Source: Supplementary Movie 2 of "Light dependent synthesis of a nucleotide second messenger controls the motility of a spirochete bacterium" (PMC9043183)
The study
The authors film the soil spirochete Leptospira kobayashii under different illumination and test whether and how light affects its movement. Leptospira have a coiled body with one internal flagellum per cell end; members of the genus are known to alternate between swimming (travelling while the body rotates) and rotating without travelling.

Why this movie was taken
To record the motility of one clone from a kanamycin-resistant library of about 2400 random Himar1 transposon mutants of strain E30. The frames are labelled "1H6 mutant", a name not used in the paper's text but apparently this clone. The label "Light ON" means the higher illumination (26.1 µmol/m²/s in the main experiments, against 0.2 for "Light OFF"; halogen lamp, about 400-700 nm). Single dark-field view, 40× objective, no fluorescent marker: cells and other particles appear bright on black. The methods give 30 frames per second for recording; no clock is printed and playback speed is not stated. Scale bar 50 µm.

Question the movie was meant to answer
How do cells of this mutant move under the brighter light, and do they change position over time?

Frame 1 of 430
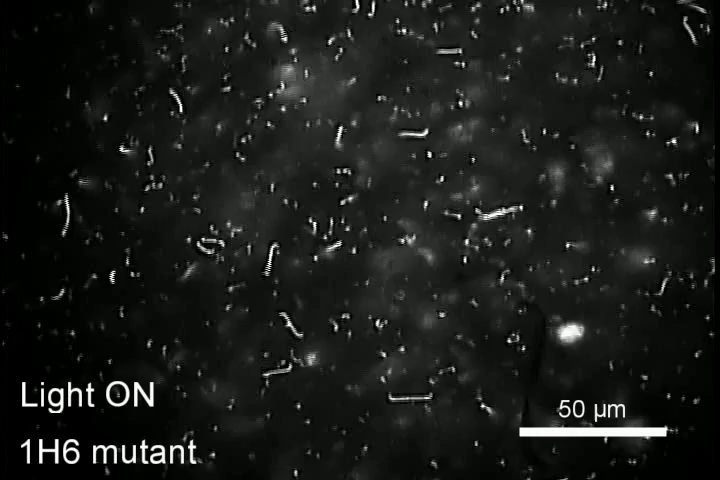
The population is a suspension of *Leptospira kobayashii*, each cell a thin, tightly coiled body with one flagellum at each end enclosed in the periplasm. In *Leptospira* generally, each motor turns its flagellum beneath the outer membrane, bending that cell end and counter-rotating the coiled body. A swimming cell typically carries a spiral leading end and a hooked trailing end; when both ends take the same form, the body keeps rotating but stops travelling (PMC7225975). In this species visible light normally induces smooth swimming (PMC8582313). The authors list the clone as a "Prd" mutant in a test of photoresponsivity, so the movie asks whether it still travels under bright light. Its disrupted gene is not given here; a defect could lie in light sensing, in signalling to the motors, or in the motors themselves.

At this moment, the in-focus cells lie scattered and in many orientations, with the longer ones about 10–15 µm long, among many small particles or partly focused cells. One cell near the bottom centre has both ends bent to the same side, while another above the centre is straight with one clearly hooked end. These shapes are compatible with rotating and swimming respectively, but a single frame cannot show either; the fine cross-striping is probably a video artefact, so I do not read it as body rotation. Displacement relative to neighbours in later frames will be the test.

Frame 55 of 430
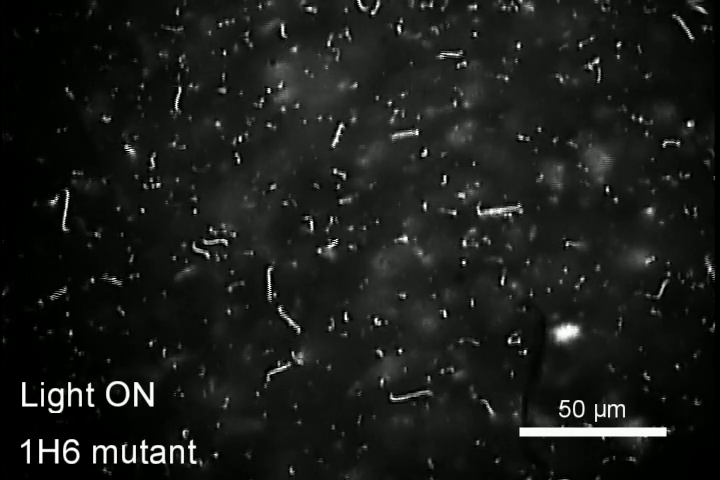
Most mutant cells keep reshaping their ends without going anywhere, which points to running motors whose effort mainly turns the body in place. The cell near the bottom centre supports this: its ends change from bent to the same side to differently angled, yet it stays put, as expected if bent ends are seen from changing sides during rotation. The hooked cell above the centre shifts only about 3 µm, partly with a slow drift of the whole field, so its shape did not predict fast swimming.

One cell left of centre differs. After little net movement until about frame 19, it advances steadily along its long axis by about 9 µm toward a neighbour that holds its place, so bulk flow is unlikely. If playback is real time, that is roughly 7 µm/s. This clone can therefore still swim under bright light, at least in some cells. Before it sets off, both of its ends bend at times; once it travels, the rear end is repeatedly hooked while the front stays straighter. This fits a change from similar ends to an asymmetric pair, although the front is too coarsely resolved to call spiral, and light cannot be assigned as the trigger.

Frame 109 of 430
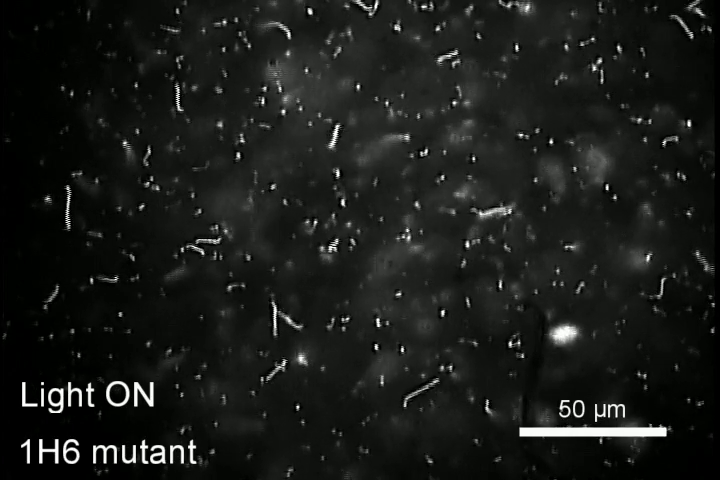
The mutant's swimming is sustained, with a clearly hooked rear. The cell left of centre keeps the same end leading and travels another 11–12 µm, about 20 µm since it set off, bringing it alongside its neighbour. Its trailing end curls into a hook again and again while the front stays nearly straight, the asymmetric form that drives swimming in other *Leptospira* (PMC7434897). If playback is real time, its average is still 6–7 µm/s. Around frames 92–97 it slips back by about 2 µm while the hook is mostly not evident, then resumes in the same direction. In other *Leptospira* such a step is attributed to the two ends briefly becoming alike (PMC7225975); that is a likely reading here. The neighbour barely moves, so neither flow nor a push explains the travel. The two overlap by the end, but a single view cannot show whether they touch.

Most other long cells still travel little. The hooked cell above the centre creeps about 3–4 µm with its straighter end leading, much slower than the main swimmer. The bottom-centre cell pivots by some 25° and drifts about 4 µm, so it is not strictly fixed; weak thrust or diffusion could do this. Swimming therefore differs among cells under the same light, suggesting that each cell's motor state matters.

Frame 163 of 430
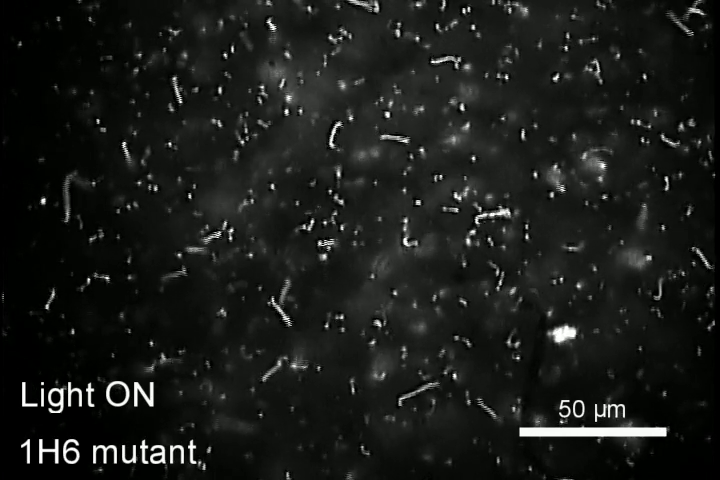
The swimmer reverses. It runs on for about ten frames, stops near frame 120 with its body still overlapping the neighbour's end, then backs out close to the line it came in on, with its former rear end leading. By the end it has retreated about 13 µm, roughly 9 µm/s if playback is real time, while the neighbour shifts only about 3 µm. The two bodies stay distinct throughout, so this is the same cell. In other *Leptospira*, reversal happens when the ends exchange spiral and hooked forms, which needs both motors to switch (PMC7225975). That is the probable cause here, but the cell blurs as it turns back, partly because the focus shifts, and its ends cannot be read. Contact with the neighbour is a possible trigger: in one study *L. kobayashii* did not reverse in free liquid but did so often with one end caught in a gel (PMC7434897).

The cell above the centre that lies just left of the hooked one stays put while its ends switch between bending to the same side and to opposite sides. A flat, rigid C could not look S-shaped from another angle, so the two bends either lie in different planes or gyrate independently. Either is compatible with turning motors producing little net thrust. The cell right of centre also reshapes its ends in place. Many newly sharp cells reflect the focus change, not arrivals.

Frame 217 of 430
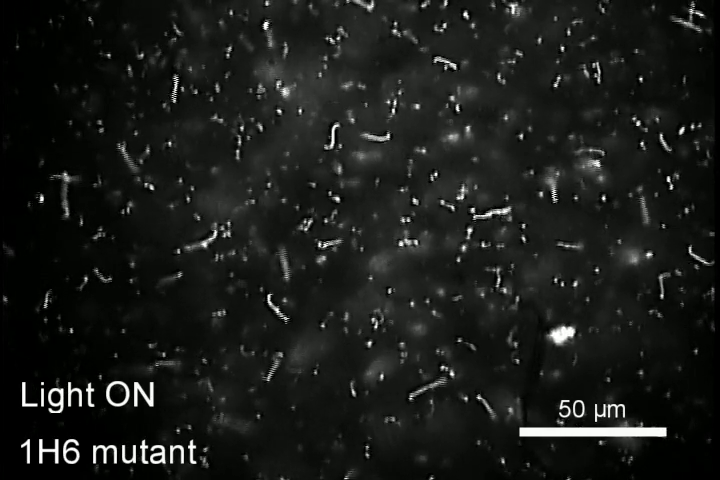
The mutant can turn while swimming, and more than one cell swims. The main swimmer keeps its reversed heading and moves about 9 µm farther away from its neighbour, back toward where it set out, still roughly 5 µm/s if playback is real time. It stays blurred, which fits a depth away from the focal plane, and its body swings by about 40° late in the interval without stopping. That is probably too quick for diffusion alone; a changed bend at one end could be steering it, but its ends are not resolved.

Above the centre, a second cell slides about 6 µm along its axis, somewhat more slowly, while the adjacent C/S-shaped cell stays in place. Its rear end repeatedly looks hooked and then straighter while the leading part is comparatively straight, which matches a hooked trailing end. Probably its two motors are producing modest asymmetric thrust. The C/S cell returns to both shapes without travelling, supporting continued gyration of its ends with little net thrust.

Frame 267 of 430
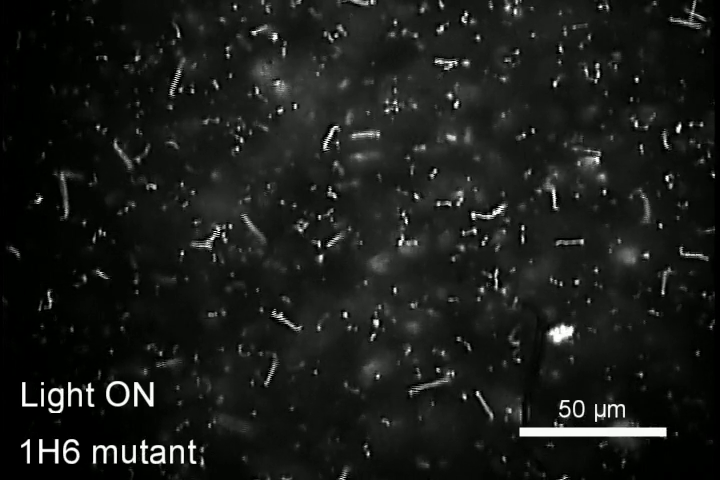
The swimmer redirects rather than stopping: its body tilts further early on, then it travels along the new axis, away from its earlier outward path. It covers about 15–16 µm, roughly 9 µm/s if playback is real time, somewhat faster than before though not perfectly even. It also sharpens toward the end, so it is probably swimming back toward the focal plane. Sustained asymmetric drive from its two motors would explain this, but its end shapes remain unresolved while it is blurred.

The neighbour it had overlapped now swims too. Both of its ends are bent at first; then, between about frames 230 and 252, its rear is hooked and its front straight, and it slides 5–6 µm in nearly the opposite direction to the swimmer, pivoting by about 20°. When both ends bend again it stops and begins to slip back. Travel thus comes with unlike ends and stalling with similar ones, as in other *Leptospira* (PMC7225975), and the opposed headings argue against shared flow.

The second traveller above the centre slides only another 3–4 µm, mostly in the first half, then nearly stalls. Its rear hook is clear early and less evident once it slows, which fits weakening asymmetry, though a hook turned toward the viewer could look straight too. The C/S cell and the cell right of centre still reshape in place.

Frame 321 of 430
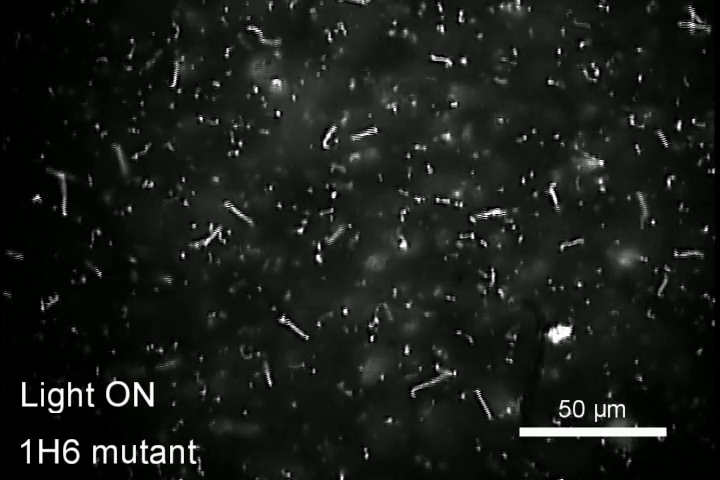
Swimming in this mutant starts and stops within single cells while the light stays constant. The main swimmer makes little headway at first, then surges about 5 µm along its axis (up to 9 µm/s if playback is real time) and nearly stalls. It stays sharp once it slows, so leaving the focal plane does not explain the stop. Its leading end, mostly straight during the surge, bends repeatedly as it slows, and its rear bends at times too. Its two ends have therefore probably become more alike; a pause in one motor is another possibility.

The neighbour does nearly the reverse: it slips back 2–3 µm with both ends bent, then from about frame 280 advances 5–6 µm in its earlier direction, almost opposite to the swimmer, with its rear end again hooked in most views. A stall and short retreat followed by travel the same way suggests that its ends became alike and then regained their earlier asymmetry.

The second traveller above the centre remains stalled, and both of its ends now appear bent, at times to the same side and at times to opposite sides. This strengthens the idea that it changed from asymmetric thrust to turning in place, like the adjacent C/S cell, which still reshapes without travelling.

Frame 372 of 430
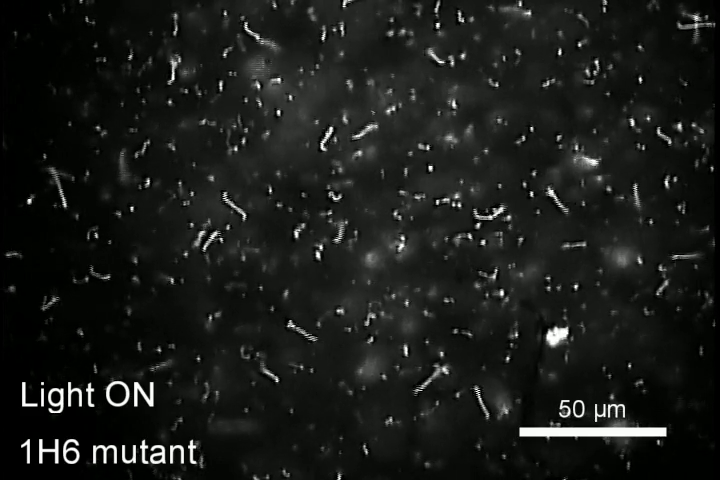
The mutant now mostly turns and pivots without travelling: swimming has lapsed, but the motors have not. Neither the main swimmer nor the cell below it moves more than about 3 µm, and the second traveller above the centre stays stalled, so the stop noted earlier is more than a brief hesitation. The cell right of centre shows that rotation continues elsewhere. Its ends go from nearly straight to bent the same way, then straighten, look different again and return to a C, with its middle barely displaced.

Farther right, another cell is hooked at one end in several views and swings by about 20–25°, yet shifts only 2–3 µm. A visible hook therefore does not guarantee useful thrust. Drive at one end may be weak and mainly turn the body, though diffusion could add to the swing. Light is unchanged, so these lapses probably reflect each cell's own motor switching, but without a Light OFF comparison an effect of sustained brightness remains possible.

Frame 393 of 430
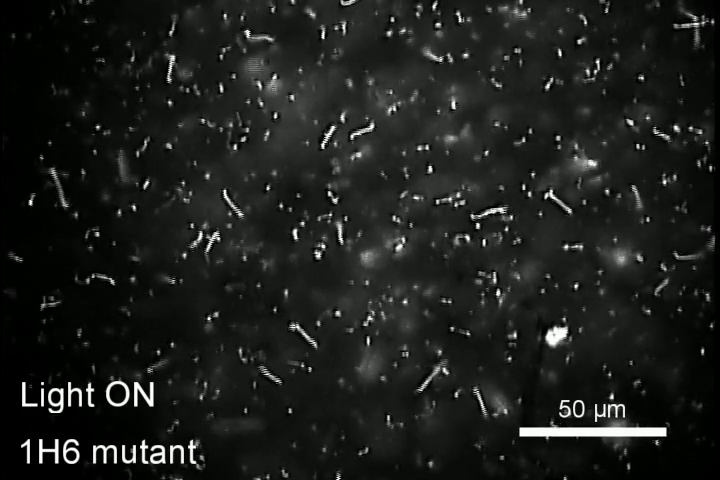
The population keeps spinning in place, and no tracked cell resumes swimming. The main swimmer, the cell below it and the second traveller all stay within about 2 µm, though the first two tilt by roughly 10°. The interval lasts only about 0.7 s if playback is real time, so it extends the lull without showing that swimming has ended.

A curved cell at the far left gives the clearest sign of rotation. Its bend cups one way, flattens, then arches the opposite way while its middle shifts only 1–2 µm, as a C-shaped body would look after half a turn; extra turns between views could be missed. The C/S cell and the cell right of centre also reshape in place, so their motors are probably still running.

Near the upper left, another cell becomes hooked and swings by about 30° without travelling. Uneven drive at its ends probably turned it, since diffusion alone would seldom do so this quickly.

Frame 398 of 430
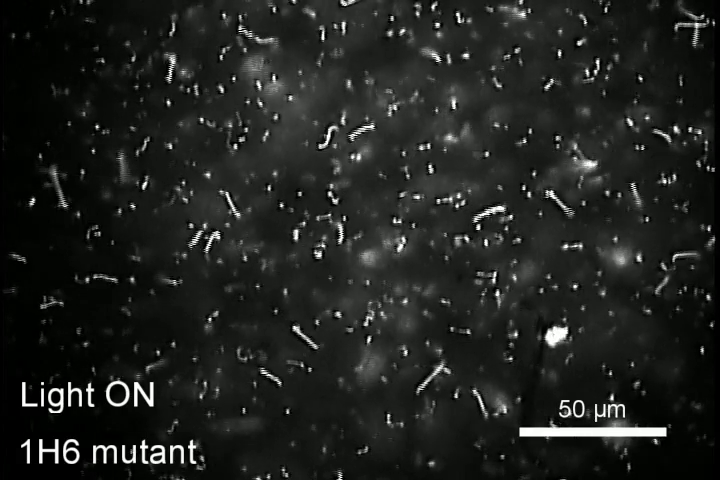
The cells' motors are still running, and their ends gyrate within a fraction of a second without carrying the bodies away. The left member of the adjacent pair above the centre goes from nearly straight to a C and then an S with almost no displacement. The C-to-S change takes only about two frames, or 0.07 s if playback is real time. Passive Brownian tumbling would hardly do this so fast, so active turning of the ends is much more likely. Its partner changes from bent at both ends to nearly straight, while the cell right of centre goes from an almost flat shape to an arch, so neighbouring cells are at different phases.

A cell at the far right turns even faster. Its one well-resolved end hooks to one side, to the other, back and across again within five frames, compatible with about one and a half turns in 0.17 s, or some 9 turns per second if playback is real time. That is close to the limit of the frame rate, so it is only an estimate.

The main swimmer barely moves, but this interval is too short to judge whether swimming could resume. The whole field is growing brighter; lamp and camera gain cannot be told apart, so I do not link any behaviour to it.

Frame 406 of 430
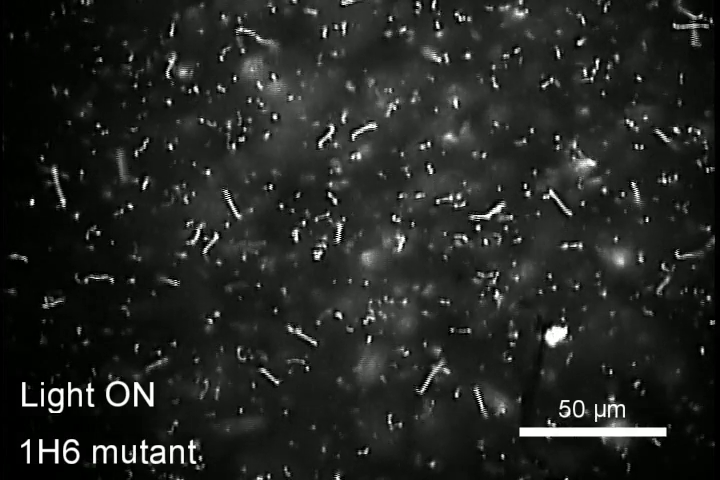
The bent ends keep gyrating, and the two ends of one cell now appear to turn at different rates. The left member of the adjacent pair goes from an S to a C by about three frames, looks almost straight two frames later, then forms an S bent the opposite way, while its middle stays within about 1 µm. Its lower end swings from one side to the other and back more than once in these eight frames, whereas its upper end crosses over only once. If playback is real time, that is roughly five cycles per second for the lower end and about half that or less for the upper. A single rigid bend could not do this, so the two motors probably drive their ends separately, without holding a steady asymmetry. Its partner is out of step, going from nearly straight to bent at both ends.

The hooked end of the far-right cell flips side several times and finishes opposite to where it began, and the cell right of centre changes from an arch to a flatter body with its right end turned up, both in place. Their motors are probably working without enough asymmetry between ends to give net thrust. No clear swimming resumes, though the interval is too short to rule it out.

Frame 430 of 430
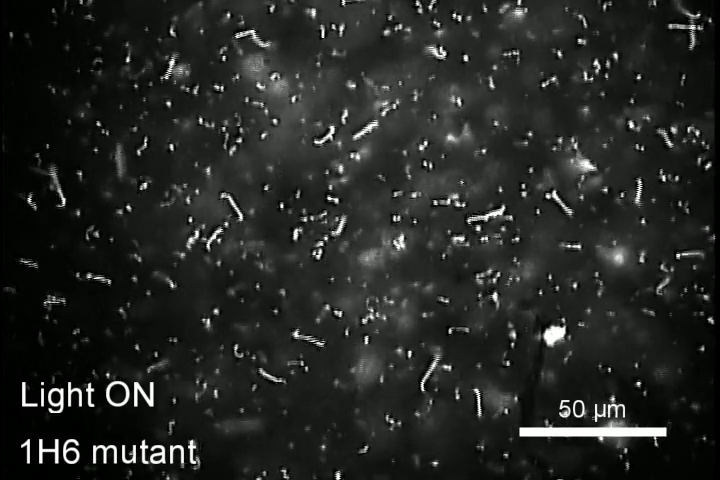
The cells end the movie still gyrating in place, with no swimmer clearly under way. Over about 0.8 s, if playback is real time, the left member of the adjacent pair passes through C and S shapes without a steady rhythm. At first its ends change sides every few frames; then, from about frame 421, the upper end stays bent to one side for some ten frames while the lower end crosses over once. Its end gyration has probably slowed or paused, though turns between frames could be missed. Its partner goes from straight to S to arched and back to straight, with both middles held within about 1 µm.

Near the top left, a cell arches, then about 0.4 s later forms a V open the opposite way, as a bent body would after an odd number of half-turns. No long cell I can follow travels more than 2–3 µm.

The field has brightened and then levelled off, with no evident return of swimming, but the cause of the brightening is unknown.

Overall, this clone's motors probably run in most cells, but only a few cells produced net thrust, and only intermittently. It can therefore spin and swim under bright light; whether light sets that balance needs matched Light OFF and wild-type comparisons.

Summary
*Leptospira* cells move by turning two internal flagella, one at each end, which bend those ends and rotate the coiled body. In other work, travel needs asymmetric ends, typically a spiral front and a hooked rear (PMC7434897, PMC7225975). Here most resolved mutant cells turned in place, their ends shifting between straight, C and S shapes. One cell set off near frame 19 (0.6 s, if playback is real time) with a hooked rear, ran about 25 µm until it overlapped a neighbour, then reversed near frame 120 (4 s) and swam back with its other end leading. It turned around frames 203–240 (7–8 s), surged again, then nearly stalled by frame 321 (10.7 s) as its leading end also began to bend. Its pace while travelling was roughly 5–9 µm/s. The neighbour made short runs of 5–6 µm with its rear hooked and slipped back when both ends bent. A second traveller slid with a hooked rear around frame 217, then stalled with both ends bent. From about frame 372 (12.4 s) to the end (14.3 s), I saw cells gyrating in place without clear swimming. Probably motors kept running while the balance between the two ends changed.

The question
The movie answers partly. Most cells I could follow gyrate in place, while a few swim intermittently and can reverse, so this clone retains swimming under brighter light. The main swimmer moves about 30 µm between frames 163 and 321; the second traveller ends about 16 µm from its start. A bright clump drifts about 5 µm over the movie, so slow drift explains part of the smaller displacements, though not the fast or opposed travel. In this species visible light normally induces smooth swimming (PMC8582313). In the paper's wild-type movie, tracked elongated objects exceeded 4 µm/s in about half of the 0.7 s windows after Light ON and about 15% before it; in this mutant under Light ON the figure was about 4%. The mutant thus resembles unlit wild type, which suggests a lost or weakened light response with working motors. This comparison is rough: optics and brightness differ, stuck objects are included, and there is no mutant Light OFF movie. Playback speed is not stated, though the supplement mentions a speed-up only for Movie 3. The field brightens from about frame 390, from lamp or camera gain, without an evident return of swimming.

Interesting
1. The main swimmer reversed near frame 120 while overlapping its neighbour and backed out at roughly 9 µm/s. The two ends probably exchanged roles, and contact may have triggered it. I am confident in the reversal, not in its cause. High-speed imaging of both ends, in dilute and crowded samples, would test this.

2. Runs came with a hooked rear and stalls with both ends bent, clearest in the neighbour (frames 217–321). This suggests the mutant can still set its ends apart but seldom holds that state. I am moderately confident, because projection hides shape. Scoring both ends against speed in many mutant and wild-type cells, light on and off, would test it.

3. The two ends of one cell swung at different rates (frames 398–406), roughly five cycles per second at one end and half that or less at the other, and a far-right cell's end turned at perhaps 9 per second. Poor coordination between motors may underlie turning in place. Confidence is moderate in the difference, low in the rates, which approach the frame limit. High-speed, three-dimensional imaging of each end would test it.

